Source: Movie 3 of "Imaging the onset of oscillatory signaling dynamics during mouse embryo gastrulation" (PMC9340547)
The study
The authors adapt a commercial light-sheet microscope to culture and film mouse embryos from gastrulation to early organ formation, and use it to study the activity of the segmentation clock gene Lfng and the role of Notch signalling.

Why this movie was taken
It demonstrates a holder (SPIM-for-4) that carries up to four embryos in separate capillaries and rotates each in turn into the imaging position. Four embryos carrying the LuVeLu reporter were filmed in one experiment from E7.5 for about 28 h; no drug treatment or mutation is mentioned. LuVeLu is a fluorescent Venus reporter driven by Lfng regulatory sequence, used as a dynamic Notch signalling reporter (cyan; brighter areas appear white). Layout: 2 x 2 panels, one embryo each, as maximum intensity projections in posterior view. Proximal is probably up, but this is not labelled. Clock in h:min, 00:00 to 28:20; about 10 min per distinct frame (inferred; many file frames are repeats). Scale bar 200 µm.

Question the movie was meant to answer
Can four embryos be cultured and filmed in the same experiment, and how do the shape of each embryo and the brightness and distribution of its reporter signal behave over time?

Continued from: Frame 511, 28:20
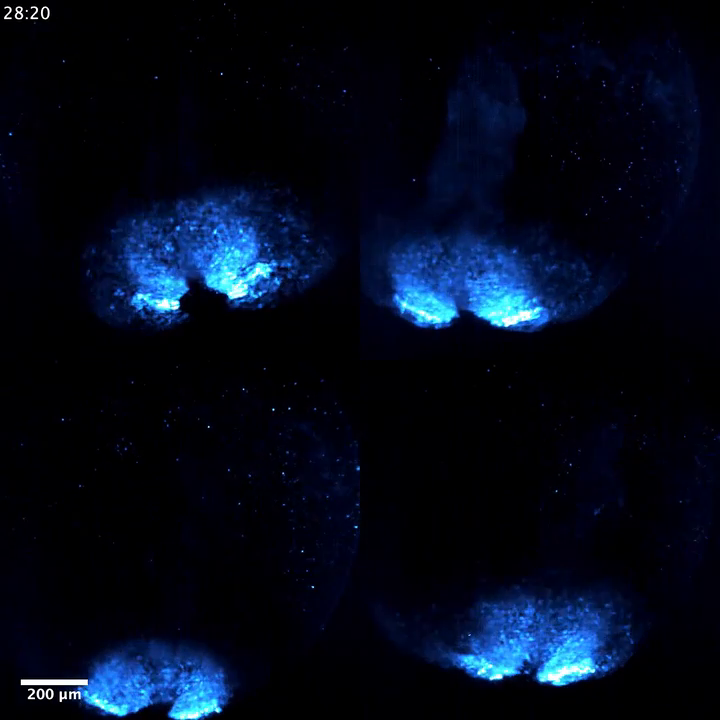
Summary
Cells leaving the primitive streak become mesoderm, and LuVeLu reports Lfng promoter activity in it through a short-lived Venus. At 00:00, all four embryos express it in a broad, mosaic posterior domain about 240–260 µm wide. The domains widen to 410–440 µm by 10:00 and 630–690 µm by 17:40, probably through ingression, spreading and division, and then stop widening. Expression first makes one broad pulse: it climbs to a peak at about 04:20 in the lower-left embryo and 07:20–09:00 in the others, then falls, midline first, leaving bright flanks and distal tissue. From about 11:30, weaker rises and falls recur every 2¼–2½ h in central and distal mesoderm, clearest in the two right-hand embryos, which run in opposite phases. This is probably the segmentation clock starting. Proximal and lateral cells later dim, and by 23:20–28:20 strong LuVeLu is concentrated in paired lobes beside a distal notch, probably the more anterior presomitic mesoderm flanking the node or midline. No clear set of segmental stripes appears, so somite formation is not shown.

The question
The movie answers the culture question clearly: four embryos were filmed together, and all kept growing and expressing LuVeLu (compare 00:00, 10:00 and 17:40) and still expressed it at 28:20. It cannot show that development was fully normal, because there is no unfilmed control, but the pulse and later cycling resemble those in the study's single-embryo control movie.

Shape is answered well until late, when the lower-left domain reaches its panel edge. Each narrow domain broadens, flattens distally and becomes bilobed around a notch.

Reporter behaviour is answered well for order and timing: pulse, cycling, then restriction to paired lobes, each on the embryo's own schedule. Absolute brightness is less reliable because of early saturation, projection through curved tissue, a shared dip at 04:30–05:00 and a shared step up at 24:20.

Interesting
1. One broad pulse precedes the cycling, hours apart between embryos, and the midline loses it before the flanks. A stage-dependent switch as cells leave the streak could explain this. A loss of Notch input is unlikely to be the whole cause, because the study's RBPjk-null embryo shows the same midline-first decline and its DAPT-treated embryo still reaches a peak. I am confident in the order, less in the cause. Aligning embryos by morphology and measuring reporter per cell in 3D, against a constitutive nuclear marker, would test it.

2. Distal mesoderm peaks about 20 minutes after more proximal tissue in the right-hand embryos, which suggests waves moving from posterior to anterior. Confidence is high in the cycling there, lower in the wave, because curved tissue is projected and the lower-left embryo shows no clear delay. Kymographs along the tissue surface in unsaturated data would test it. Tracking single cells would also show whether the early mosaic of bright and dim neighbours reflects differing fate or unsynchronised expression.

3. A rounded, diffuse midline body appears in the lower-left embryo from about 15:20 and later in the upper-right, but loses definition by 28:00. It may be deeper streak tissue or the allantois base; confidence is low. Optical sections with Brachyury and allantois markers such as Tbx4 could identify it.

